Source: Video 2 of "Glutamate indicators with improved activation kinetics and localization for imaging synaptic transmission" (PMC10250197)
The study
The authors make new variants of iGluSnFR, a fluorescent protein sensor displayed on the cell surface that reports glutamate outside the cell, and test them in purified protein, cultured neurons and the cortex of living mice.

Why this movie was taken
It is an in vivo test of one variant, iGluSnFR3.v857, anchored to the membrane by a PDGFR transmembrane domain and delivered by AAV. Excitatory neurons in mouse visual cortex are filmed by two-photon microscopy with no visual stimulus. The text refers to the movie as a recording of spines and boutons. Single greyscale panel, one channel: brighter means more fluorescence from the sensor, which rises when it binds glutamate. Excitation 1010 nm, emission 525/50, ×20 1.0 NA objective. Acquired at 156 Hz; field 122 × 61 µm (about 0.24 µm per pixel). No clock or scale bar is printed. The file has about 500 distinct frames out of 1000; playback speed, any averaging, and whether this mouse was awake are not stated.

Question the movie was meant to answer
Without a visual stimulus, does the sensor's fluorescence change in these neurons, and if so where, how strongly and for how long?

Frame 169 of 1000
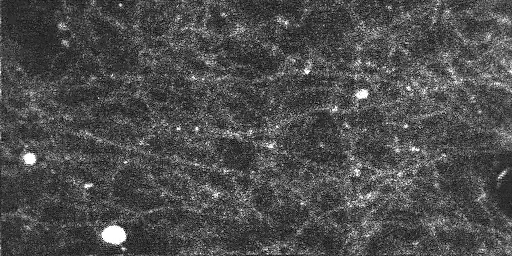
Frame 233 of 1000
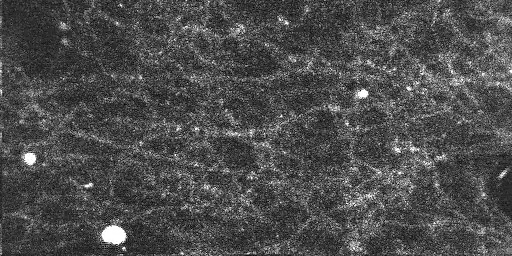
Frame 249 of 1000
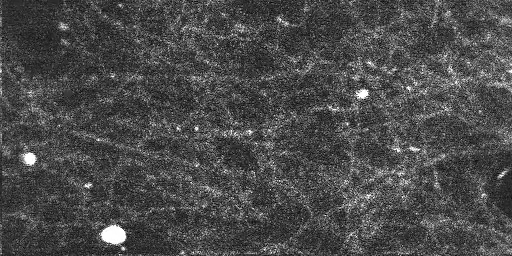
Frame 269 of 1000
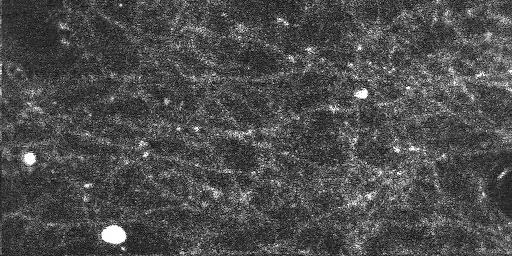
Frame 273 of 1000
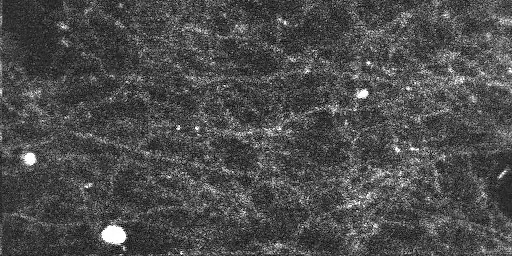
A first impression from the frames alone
Cortical glutamate release stops across the field several times, and each clear pause ends in a near-synchronous restart. Seen: clear flashes nearly vanish at labels 153-161, 243-265, 433-447 and 503-523, and more shallowly at 375-389. The mesh dims by 5-7 % in the clearest pauses while steady puncta keep their brightness. Several sites then light within one or two images, about thirteen at 269. Inference: many axons stop and restart together, as in a brief network down state. The pauses last only about 35-80 ms if each distinct image is one 156 Hz scan, and the background does not predict them. Small axial movement is the main rival.

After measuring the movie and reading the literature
Cortical glutamate flashes pause, then restart together
In one two-photon movie of unstimulated mouse visual cortex, clear glutamate flashes across the 122 µm field fall by 71-89 % together in five brief pauses, three of them very secure and ending in an abrupt shared restart, as expected if the local network briefly goes quiet.

Three things are missing. No electrical recording, no glutamate-insensitive channel and no second unstimulated movie exist here, so spiking silence, a true down state and repetition remain untested.

What is seen is a coordinated fall in clear glutamate flashes. Across 1805 onsets at 904 sites, the five listed pauses contain 5, 4, 5, 6 and 6 onsets where 45, 25, 33, 24 and 21 were expected. When each site's events are shifted independently, windows so empty never arise in 1000 runs for the three strongest pauses (243-265, 433-447, 503-523), and arise in 0.8 % and 2.1 % of runs for 151-161 and 379-389. All four quadrants fall each time, although counts per quadrant are small. A burst follows within three images in four of five pauses; after 379-389 it is not significant (p=0.07). Thus the shared restart is not universal.

Several measurements narrow the claim. At a lower detection threshold, events fall only to 37-62 % of trend, so I cannot say that all release stops. Unsaturated steady puncta dim 2.6-4.9 %, against 4.4-6.5 % for matched neuropil, so the first reader's statement that puncta keep their brightness is only partly right. Blurring control images by one pixel removes two-thirds of clear flashes, so defocus deserves respect. Yet fine and coarse static structure dim equally, which defocus should not allow, and the dimming is largest where flashes are commonest. A 5 % laser dip removes only a fifth of flashes. TTX-silenced culture shows no coordination, a consistent but imperfect control.

The time scale needs correction. Flashes decay by over half per image, while the paper's 28 ms decay predicts about a fifth; bleaching also suggests 6-10 s of exposure, not 3.2 s. The two estimates agree only loosely. Pauses probably last 80-310 ms rather than 35-80 ms, near published mouse OFF periods of 122 ms on average.

The likeliest explanation, inferred, is a brief OFF or down-like period of the local network, about 78 %. Many of the authors' V1 recordings used light anaesthesia, but this animal's state is not stated. The paper does not plot Video 2 in the text or figures viewed, including Fig. 5, Extended Data Fig. 7 and Supplementary Figs 2-6. The nearest paper opened, PMC4686423, already shows such silences in spikes. What is new is only their appearance at synapse scale in glutamate, in one movie.

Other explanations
1. Small axial movement (about 11 %). For: no second channel; steady puncta dim 2.6-4.9 %; blurring control images by 1 px cuts z>6 flashes from 4.3 to 1.4 per image, a large part of the effect. Against: pauses reach 0.63; fine and coarse static structure dim equally (4.2-5.8 vs 4.1-6.4 %), whereas blur would cut fine structure more; lateral change at most about 0.1 px; dimming follows activity. 2. Laser or gain dip (about 4 %). For: dimming is roughly proportional to brightness. Against: a 5 % loss cuts flashes only from 4.3 to 3.4; dimming is activity-weighted and puncta dim less. 3. Codec or display (about 2 %): frame-difference steps near 100, 195, 600, 680 and 910 do not coincide with pause edges, but 151-161 lies inside one low-difference block. 4. Chance (<1 % for the three secure pauses; the 379-389 pause alone could be, p=0.021). 5. A few axons supplying many sites (about 4 %): the surrogate does not exclude it; against it, all four quadrants fall.

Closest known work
Nearest: PMC4686423 (opened, passages): OFF periods in mouse cortex, mean 122 ms, about 1/s, seen in spikes and LFP during TRN activation. Same: brief shared silence. Different: there spiking was measured and induced; here glutamate release sites, spontaneous, no electrophysiology. PMC4712264 (opened, passages): slow oscillation review, synaptic activity in Up and near silence in Down states. PMC12904790, iGluSnFR4 (opened, keyword passages): same sensor family, no spontaneous population pauses found there. PMC5114608 (opened, passages): iGluSnFR fluctuations near plaques, unsynchronised. PMC12632314 (abstract only): induced ON/OFF periods. PMC10250197 is the source. Left as new: only the synapse-scale glutamate view.

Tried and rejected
Independent-site chance; lateral drift; gain loss and blur (blur explains part of the flash loss but not the preserved fine structure; the 0.85 gain simulation gave a non-monotonic count, 5.36, and is not relied on); codec steps; periodic heart or breathing rhythm: no dominant spectral peak, though the autocorrelation only covers 40 images. Injected events were recovered 100 % in pause and control, but were too bright to test weak events.

